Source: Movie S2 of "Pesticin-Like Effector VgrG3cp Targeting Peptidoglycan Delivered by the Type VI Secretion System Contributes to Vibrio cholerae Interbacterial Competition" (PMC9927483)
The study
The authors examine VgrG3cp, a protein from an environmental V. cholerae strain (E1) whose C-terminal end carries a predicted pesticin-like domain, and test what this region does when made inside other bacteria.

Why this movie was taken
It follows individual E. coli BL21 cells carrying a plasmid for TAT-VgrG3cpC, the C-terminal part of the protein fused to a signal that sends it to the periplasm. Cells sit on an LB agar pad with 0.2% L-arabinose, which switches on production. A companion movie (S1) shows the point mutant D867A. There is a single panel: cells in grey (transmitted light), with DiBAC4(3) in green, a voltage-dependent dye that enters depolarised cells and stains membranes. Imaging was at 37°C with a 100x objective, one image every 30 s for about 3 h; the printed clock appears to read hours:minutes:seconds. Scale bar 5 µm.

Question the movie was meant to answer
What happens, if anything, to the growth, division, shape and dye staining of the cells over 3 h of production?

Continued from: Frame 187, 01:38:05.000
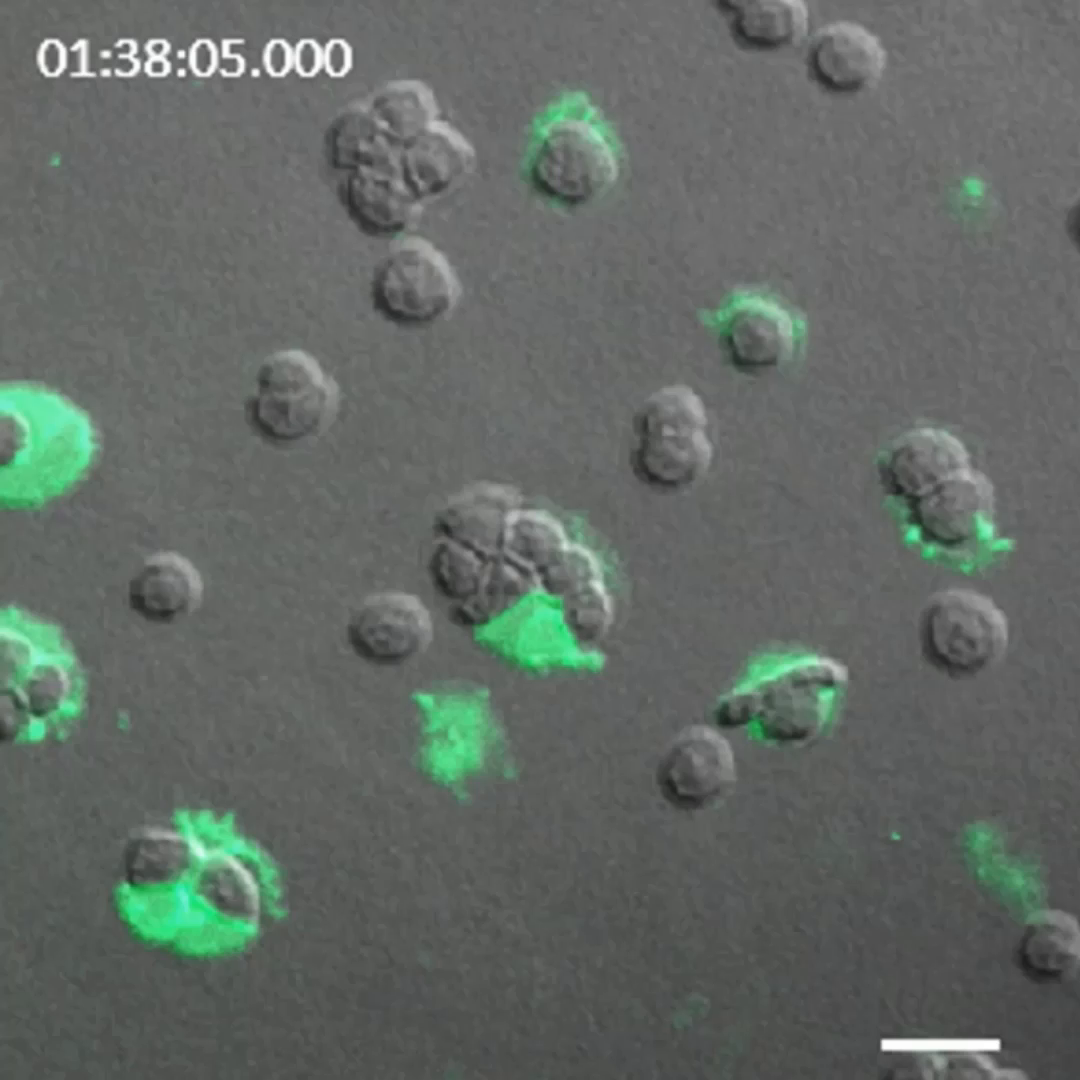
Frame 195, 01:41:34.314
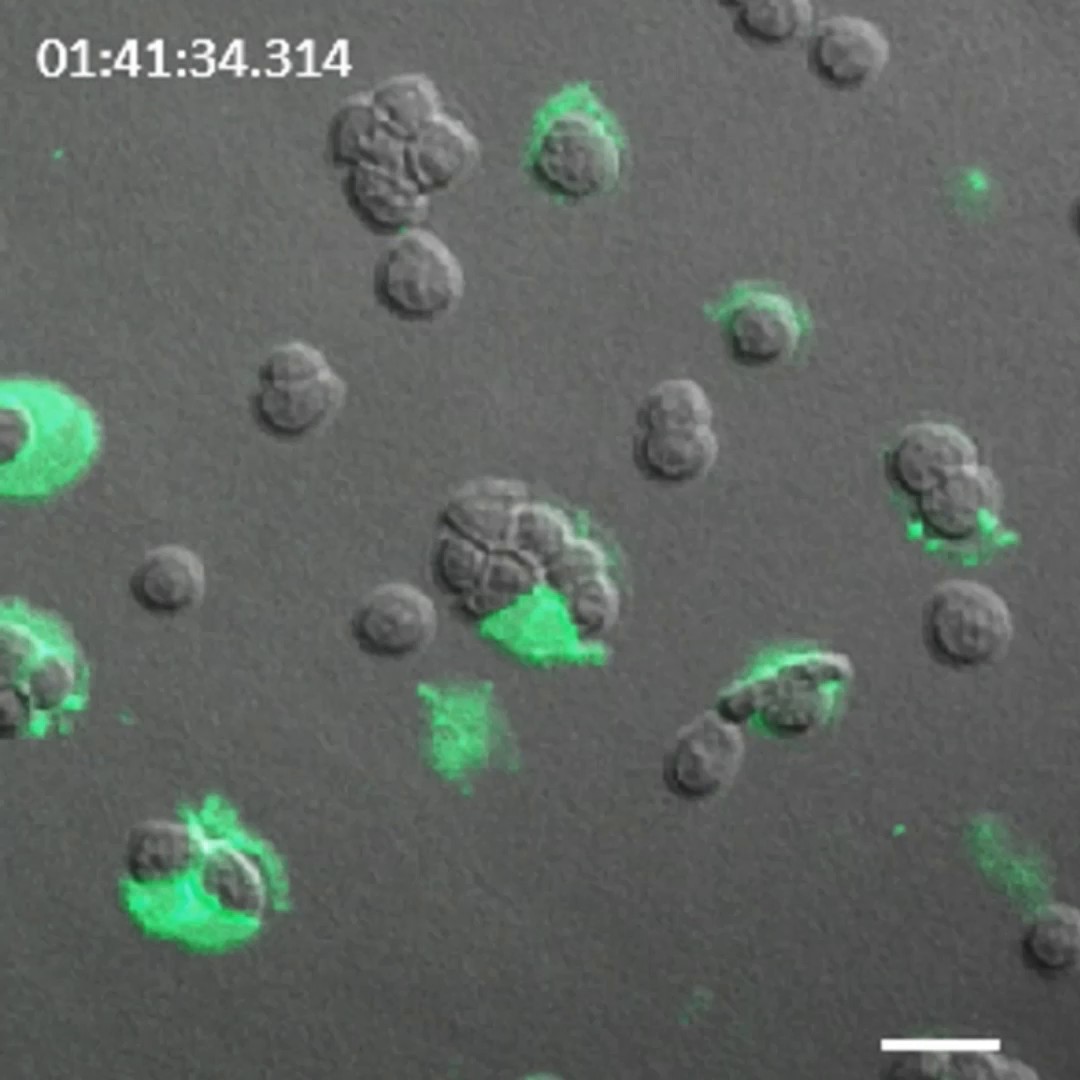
The surviving envelopes prove pliable. The sphere below the mixed cluster goes from nearly round to egg-shaped, mostly within the first 1.5 min, and by 1:41 its narrower end meets the dark narrow body. The free cell below the upper cluster, once oval and by now nearly round, becomes slightly pear-shaped over the same minutes, its narrow end where it meets that cluster. DiBAC4(3) stays out of both, so the inner membranes probably remain energised as the cells deform. Turgor may be bulging a locally weak wall, but two cells pointing toward neighbours they have just reached also suggests adhesion or shared outer-membrane material drawing them together; the movie cannot separate these.

No further cell lyses, and no pair separates. The lower-left survivors still exclude dye about 22 min after the cell between them lysed, and the large central cluster holds its shape around the stained wedge. The older ghosts stay filled with dye, as expected if their exposed membranes keep binding it.

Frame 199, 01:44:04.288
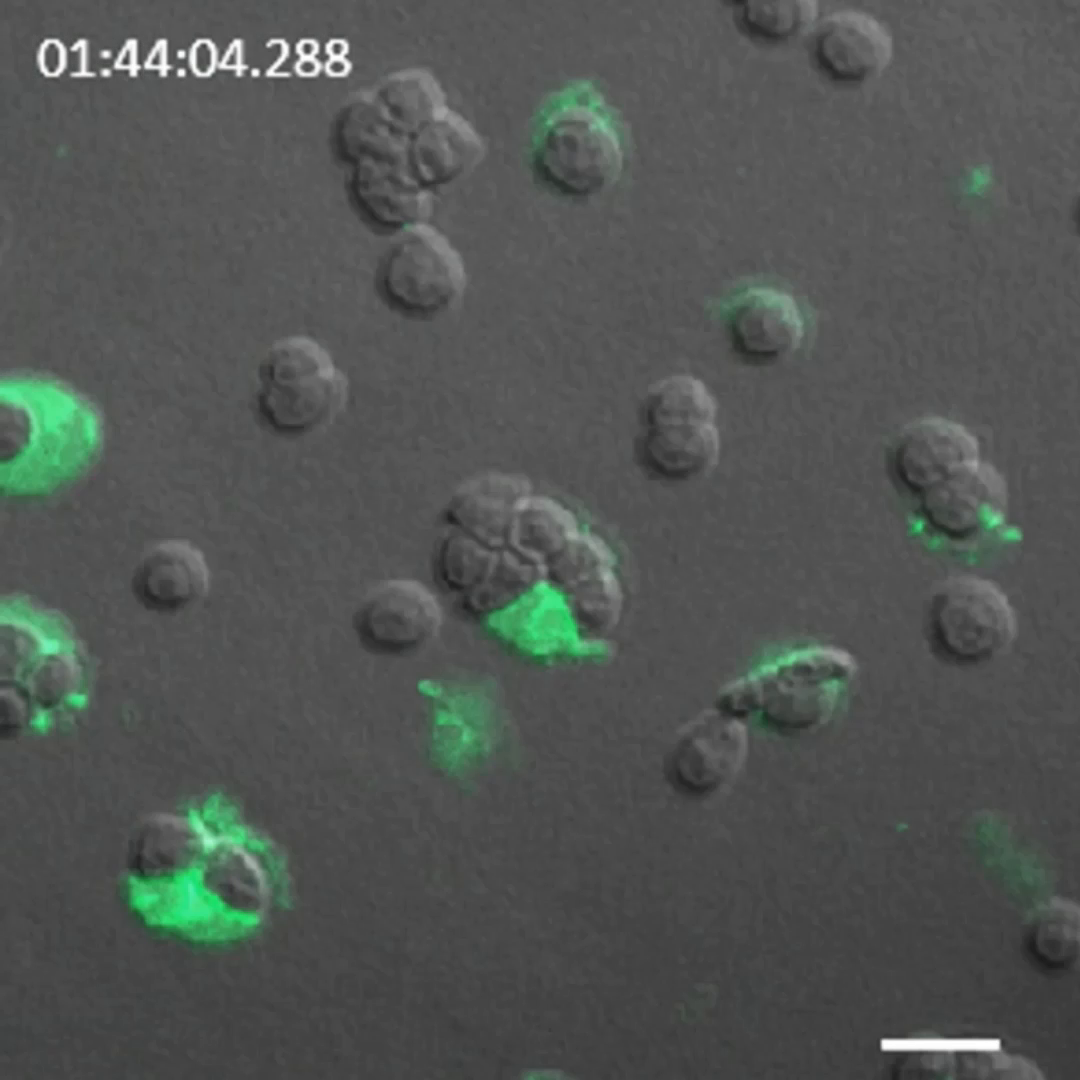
The population holds its sealed, non-dividing state over these 2.5 min: no cell lyses or takes DiBAC4(3) into its body, no pair separates, and any growth is too small to measure. Survivors next to ghosts, including the two in the lower-left cluster and those around the stained wedge, keep their relief and exclude the dye, so they probably remain energised.

The egg-shaped sphere below the mixed cluster neither rounds up again nor reaches further, and its narrow end stays against the dark body. A brief bulge relaxing under turgor would not hold like this; a lasting attachment or a locally yielded wall fits better, though neither is shown.

The dye in several remnants weakens, but it rises and falls together with the background, so it does not indicate membrane breakdown. Inner rings persist in several isolated spheres while changing in size and clarity, which keeps vacuoles or infolded inner membrane possible but does not establish them.

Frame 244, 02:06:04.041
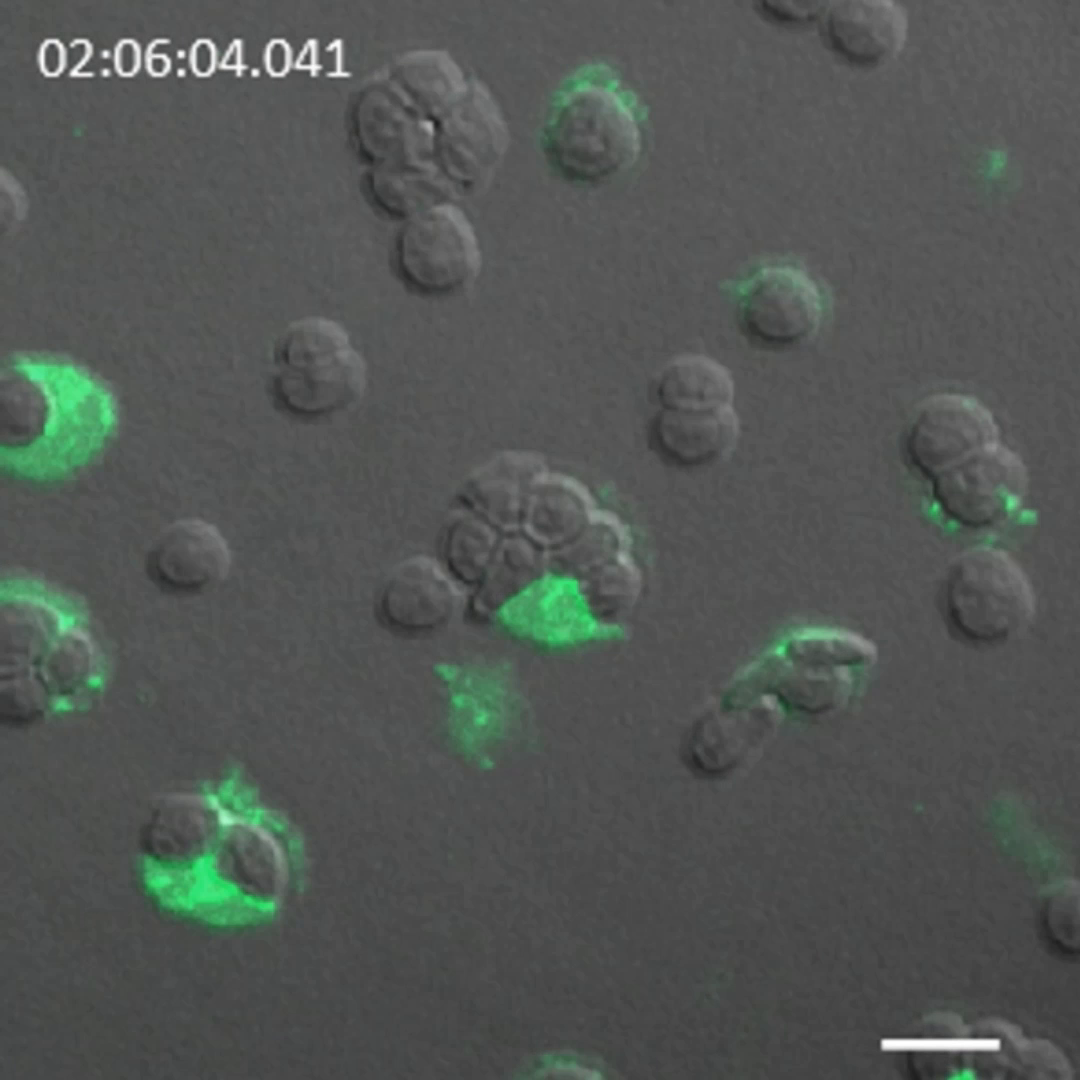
The surviving envelopes keep yielding unevenly as the sealed cells slowly expand. The egg-shaped cell below the mixed cluster extends further, mainly after about 1:54, and now has a distinct rounded lobe at its leading end. This renewed extension favours local yielding or growth of a weakened wall, although its neighbour may still be pulling.

That neighbour is failing in a different way. Between about 2:04 and 2:06 the dark narrow body loses its relief, and a pale rod-shaped strip remains in its place, with DiBAC4(3) beginning to enter. Its contents have probably leaked out, but the envelope keeps its rod outline instead of bursting, as expected if this cell retained more wall.

Elsewhere, the pairs and cluster members become larger and rounder, and cells in the upper cluster bulge around a small central gap. The outlines between partners sharpen, but no pair separates.

The lobed cell and the other tracked survivors still exclude DiBAC4(3). At the left margin, one sits in a smooth hollow in the stained ghost, suggesting that its turgor indents the slack envelope. Inner rings fade in several spheres, but image contrast has also fallen, so this says little about vacuoles.

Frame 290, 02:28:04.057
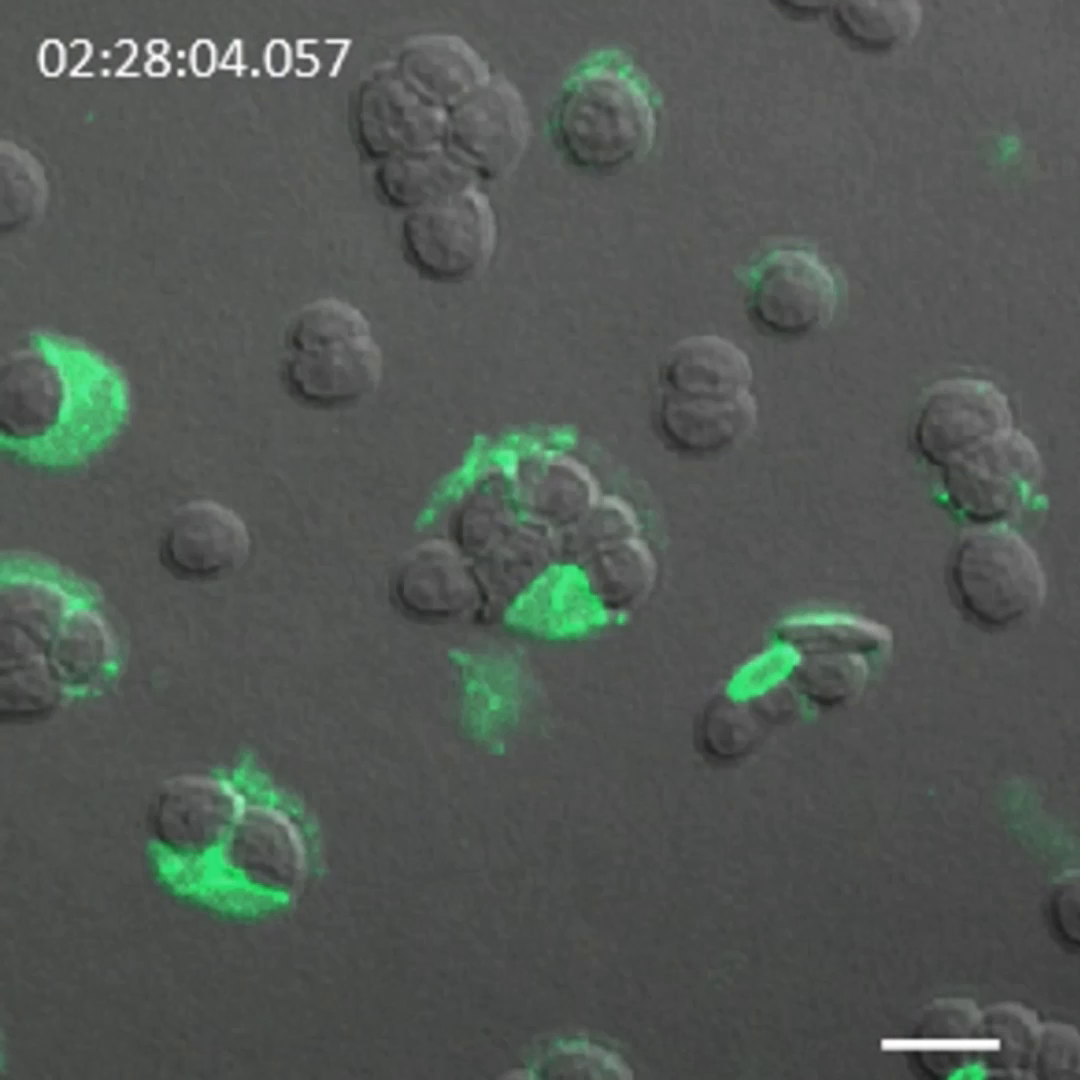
Two cells lose their membrane barrier, at very different speeds. In the large central cluster, the top cell excludes DiBAC4(3) until 2:24:34, but by 2:25:05 its rounded surface has gone and ragged, stained membrane spreads beyond the cluster's former edge. The earlier wedge was hemmed in by neighbours; this cell had a free outer face, so turgor probably burst the weakened envelope outward there. The neighbours touching it still exclude the dye.

In the mixed cluster, the pale strip fills with dye gradually: staining that began at about 2:05:30 is half complete near 2:12 and levels off by about 2:16, after which a compact, smooth-edged rod persists. A steady 10 min rise without loss of shape is unlike every rupture so far. It fits an inner membrane that leaks while the wall still holds a rod, though dye slowly entering an already dead cell remains possible.

The other tracked survivors stay unstained and swell slightly, the pairs broaden without separating, and the lower cell beside the dye crescent bulges unevenly, as expected if its wall yields locally.

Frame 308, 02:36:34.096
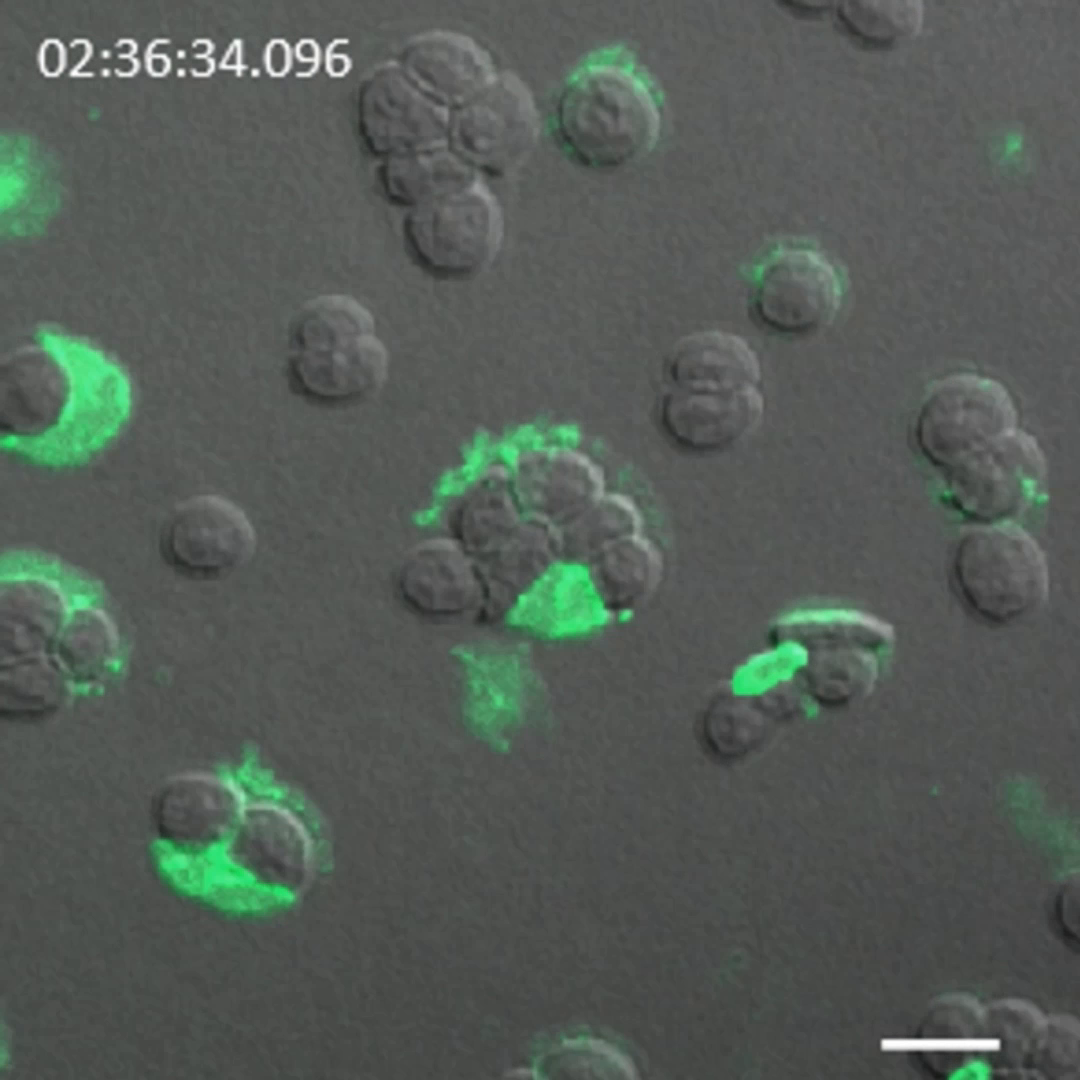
Another envelope bursts, this time in a sphere with no neighbour touching the part of it in view. The upper cell at the left margin keeps its relief and excludes DiBAC4(3) until 2:32:34, but by 2:33:34 it is a diffuse, stained cloud, brightest at its core and wider than the cell was. With nothing pressing on its visible face, the weakened envelope probably tore under turgor and its membranes spread outward, unlike the wedge held between neighbours. The cloud then persists, slightly fainter. Like it, the hazy patch below the large central cluster is the remnant of a lysed cell, the granular one that failed first.

In the central cluster, surviving cells round up beneath the ragged membrane of the burst top cell, probably swelling into the space it left. The stained rod in the mixed cluster keeps its size and outline, so it is still held by something stiffer than a slack membrane, probably retained wall. The other tracked survivors exclude dye and broaden slightly; no pair separates.

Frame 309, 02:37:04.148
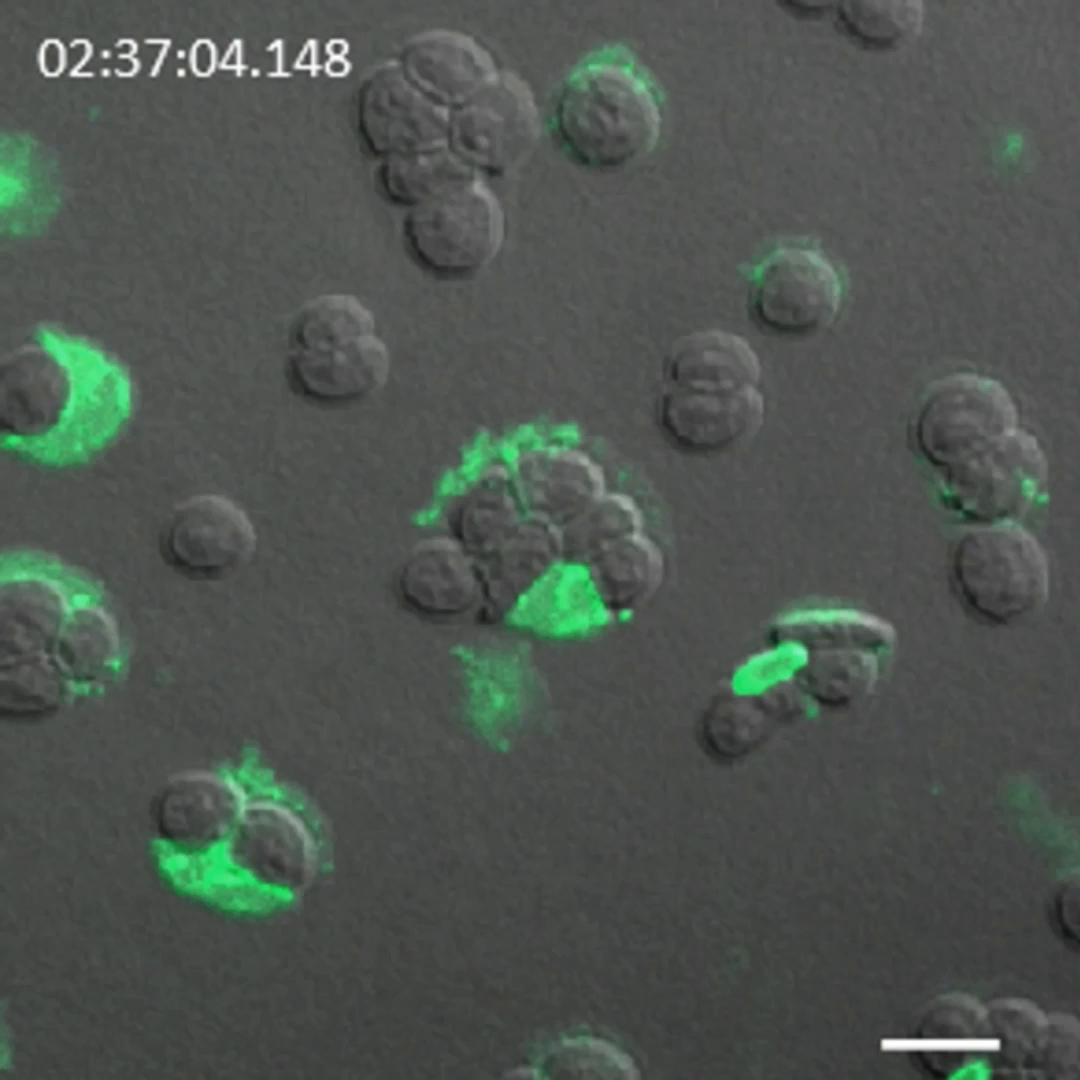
The system does not visibly change over these 30 s: no cell bursts or takes DiBAC4(3) into its body, and no pair separates. The spheres, pairs and cluster members keep their relief and exclude the dye, including the cell seated in the stained ghost at the left margin and those rounding up beneath the burst top cell. They therefore probably remain energised.

The cloud left by the sphere that burst about 3.5 min ago neither spreads nor disperses. The rupture itself was fast, and the membranes it released now hold together, perhaps adhering to one another or trapped against the agar.

In the mixed cluster, the stained rod keeps the same outline, now about 20 min after its dye levelled off. Its persistent rod form again favours depolarisation with much of the wall still in place.

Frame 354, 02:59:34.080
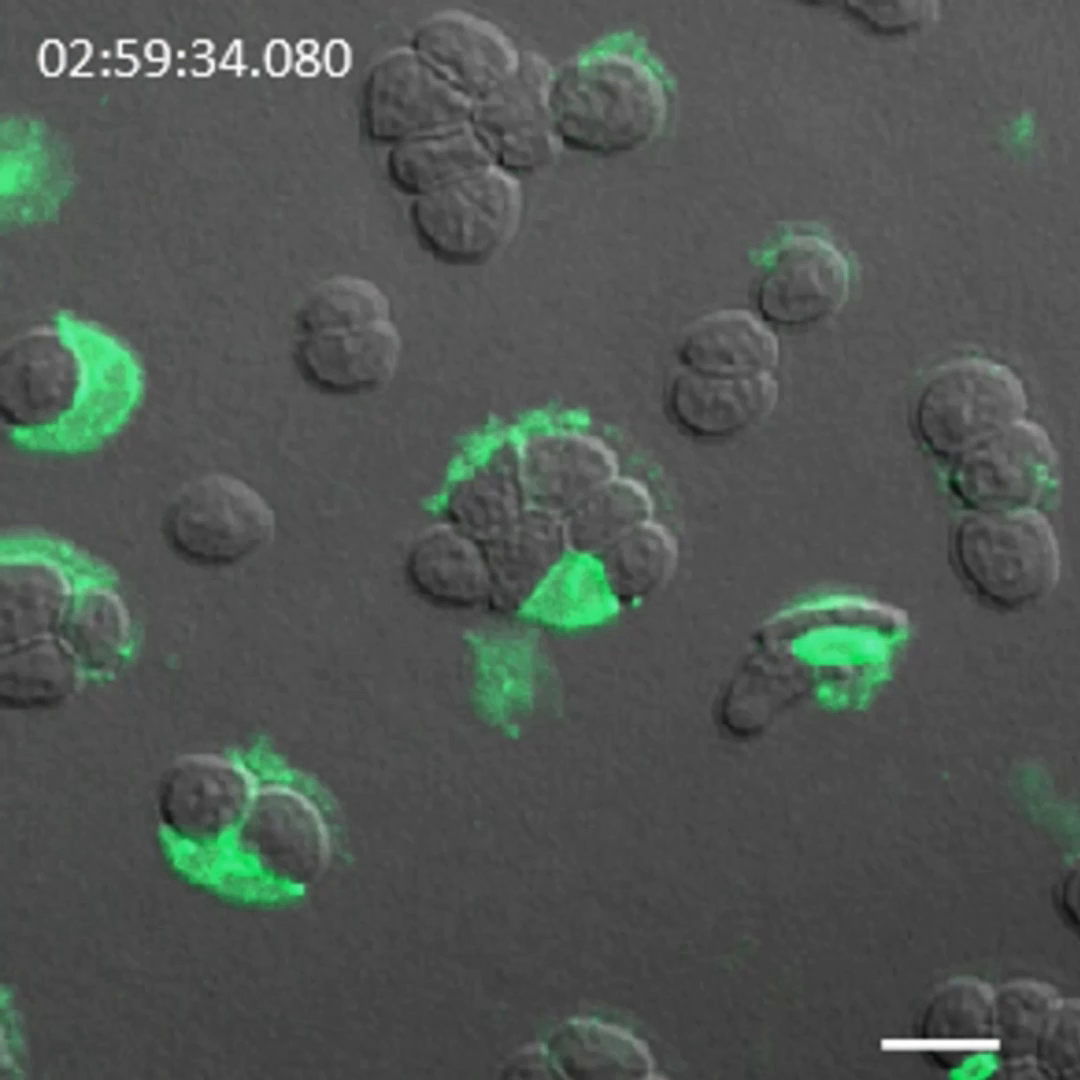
In the mixed cluster, the sphere tucked beneath the long narrow cell bursts. It keeps its relief and excludes DiBAC4(3) until 2:49:34, but by 2:50:34 ragged, stained membrane spreads from its free side, again a fast failure after a long sealed phase. The dead rod slides into the vacated space: at 2:50:34 it is part-way there, and by 2:51:04 it lies under the narrow cell where the sphere was. The lobed cell moves into the rod's former position as the rod leaves, so it probably pushes. A body that moves without crumpling fits the idea that it kept much of its wall. The narrow cell above bows slightly but stays unstained.

Elsewhere, cells still enlarge while excluding dye: the dye-capped sphere swells into contact with the upper cluster at about 2:45, and the isolated sphere left of centre becomes oval, roughly 4.5 by 3.7 µm. No pair separates. After three hours, these cells have gained size without completing division, and failure remains sudden and individual, as expected of a weakened wall.

